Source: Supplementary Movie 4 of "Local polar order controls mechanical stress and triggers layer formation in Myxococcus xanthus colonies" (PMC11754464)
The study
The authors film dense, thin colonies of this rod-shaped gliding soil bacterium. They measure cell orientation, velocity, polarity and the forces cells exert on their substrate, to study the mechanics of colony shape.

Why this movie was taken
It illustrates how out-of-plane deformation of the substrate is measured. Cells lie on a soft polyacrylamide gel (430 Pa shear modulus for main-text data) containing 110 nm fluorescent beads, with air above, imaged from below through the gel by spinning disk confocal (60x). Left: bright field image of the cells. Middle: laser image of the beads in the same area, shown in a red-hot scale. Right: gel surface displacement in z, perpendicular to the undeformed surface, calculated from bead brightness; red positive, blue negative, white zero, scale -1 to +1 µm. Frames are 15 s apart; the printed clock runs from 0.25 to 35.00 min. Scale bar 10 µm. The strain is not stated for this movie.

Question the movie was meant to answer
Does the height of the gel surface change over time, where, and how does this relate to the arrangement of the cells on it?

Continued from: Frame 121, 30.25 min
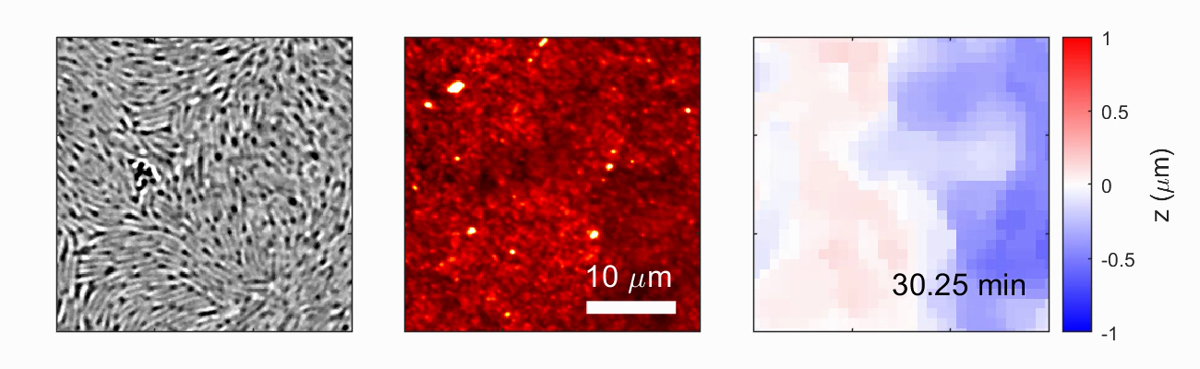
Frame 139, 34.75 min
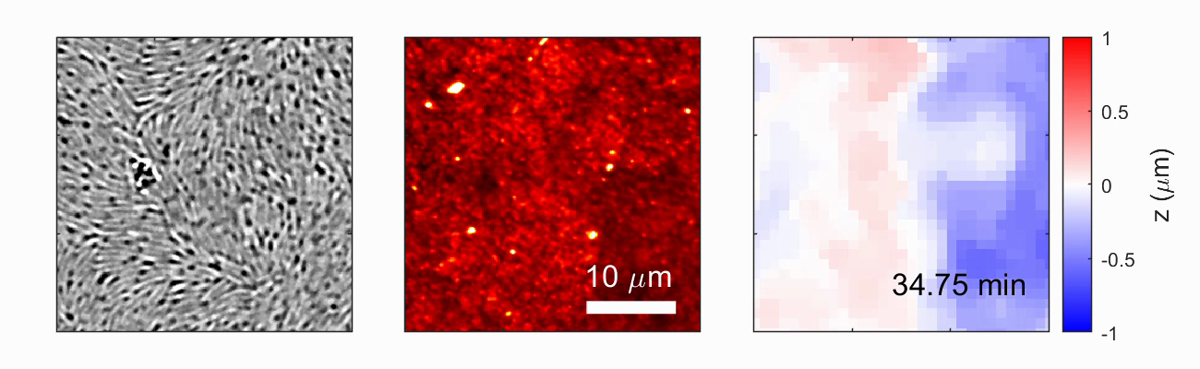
The layer is separating its load into two more distinct depressions, extending the release seen in the last note. Gel between them keeps rising, from about −0.1 to −0.2 µm to near zero by roughly 32–33 min, and beads there brighten while rods still cover it. It then holds, softening slightly by 34.75 min. The depressed area shrinks from about 390 to 310 µm², and the shallow tongue toward the dark cluster retreats. The second layer has thus probably withdrawn from the middle of the basin, and the elastic gel has recovered under a single layer. The change is reversible, so the gel is not permanently dented.

The lower lobe remains near −0.6 µm, but its deepest part shifts a few micrometres toward the rods' convergence point, mostly after 32.5 min. That point stays on the lobe's margin, with flat gel on the side the rods fan from and depressed gel beyond, consistent with cells crowding into an overlapping layer there.

Beside the upper depression, a bulge strengthens to about +0.2 µm by 31.75 min and then broadens, under continuous cell cover. Nearly incompressible gel displaced from the neighbouring depression could produce this, as could upward traction or liquid tension.

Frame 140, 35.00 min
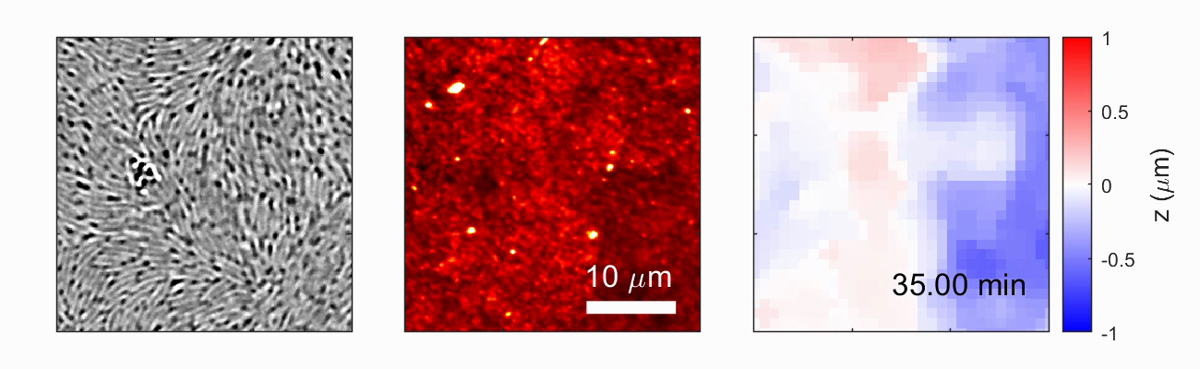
The layer holds its load almost unchanged over these last 15 s. Rods shift and turn slightly, most visibly just above the dark cluster, but their domains stay intact. The upper depression remains near −0.3 to −0.4 µm, the lower lobe near −0.6 µm beside the rods' convergence point, and the gel between them near zero. The weak raised ridge thins between its two patches, a change too small to interpret.

This stability suggests that load follows collective arrangements lasting minutes, rather than the steps of single cells. Over the whole movie, gel height tracked how many cells were stacked, as far as it can be judged: raised under the cell-free gap, near zero under one clean layer, and about half a micrometre down under mottled, poorly aligned rods that are probably two layers. The depressions repeatedly appeared at or beside converging rods and later spread or withdrew. What presses the extra layer into the gel is not shown; surface tension of the thin liquid film is a likely candidate.

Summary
*Myxococcus xanthus* rods glide and, in other work, reverse, using pili and substrate-gripping Agl–Glt complexes. Packed together, they align into domains that bend and converge, and here they probably also climb over one another. The authors' description of this movie says that a second layer of cells pushes the gel down; the frames fit that.

At 0.25 min, two depressions of −0.3 to −0.35 µm lie under a nearly confluent sheet. From about 4 to 12 min, a new lobe starts at a comet-like bend resembling a +1/2 defect, deepens to about −0.5 µm and travels with it, while a second arm sinks where another fan of rods had converged. The depressions merge by about 13 min, and the depressed area grows from about 180–210 µm² to about 500 µm², half the field, at 18–24 min. It then splits, briefly rejoins near 28 min, and shrinks to about 310 µm² by 35 min as gel between its deep sites rises to near zero. A flank gap opens around 5–6 min, narrows, reopens and is filled by 28 min; gel beneath it rises by up to +0.4 µm and falls with it.

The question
Yes. Surface height changes within minutes, from about −0.6 to +0.4 µm, and depressions cross the field: compare 0.25, 9.00, 17.00 and 35.00 min. Bead dimming and brightening agree, but height is calculated from brightness, so they are not independent evidence.

Height relates to how many cells are stacked. Gel is highest under the cell-free gap, near zero under one aligned layer, and from 12 min on mostly sits on a plateau of −0.3 to −0.5 µm, roughly one cell thickness, under mottled, less aligned rods. Bent alignment alone is not enough: the arch at 26.00 min lies on flat gel, and the depression starts beyond the point where its rods converge. The layers are not imaged separately, and the force pressing them down is not measured.

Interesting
1. Gel height appears to step with layer number: no cells, one layer, two layers. Liquid surface tension probably presses the extra thickness into the soft gel. Confidence is high for the gap, moderate for the second layer, low for the force. Test with sparse fluorescent cells and z-stacks, imaging the liquid surface and varying humidity and gel stiffness.

2. New depressions start at or beside converging rods and then spread well beyond them, so a +1/2 defect may seed a second layer that persists without it. Confidence is moderate, because only a few sites are seen. Test by following many +1/2 defects that do and do not form a layer, with non-motile mutants as controls.

3. The layering seems reversible. After about 25 min the depressed area shrinks and gel recovers without losing cell cover; around 29.25–30.25 min a ragged band of rods at the basin's margin repacks as nearby gel rises. Cells may rejoin the layer below. Confidence is moderate for withdrawal, low for the band's role. Test by tracking single labelled cells between layers, together with in-plane traction.

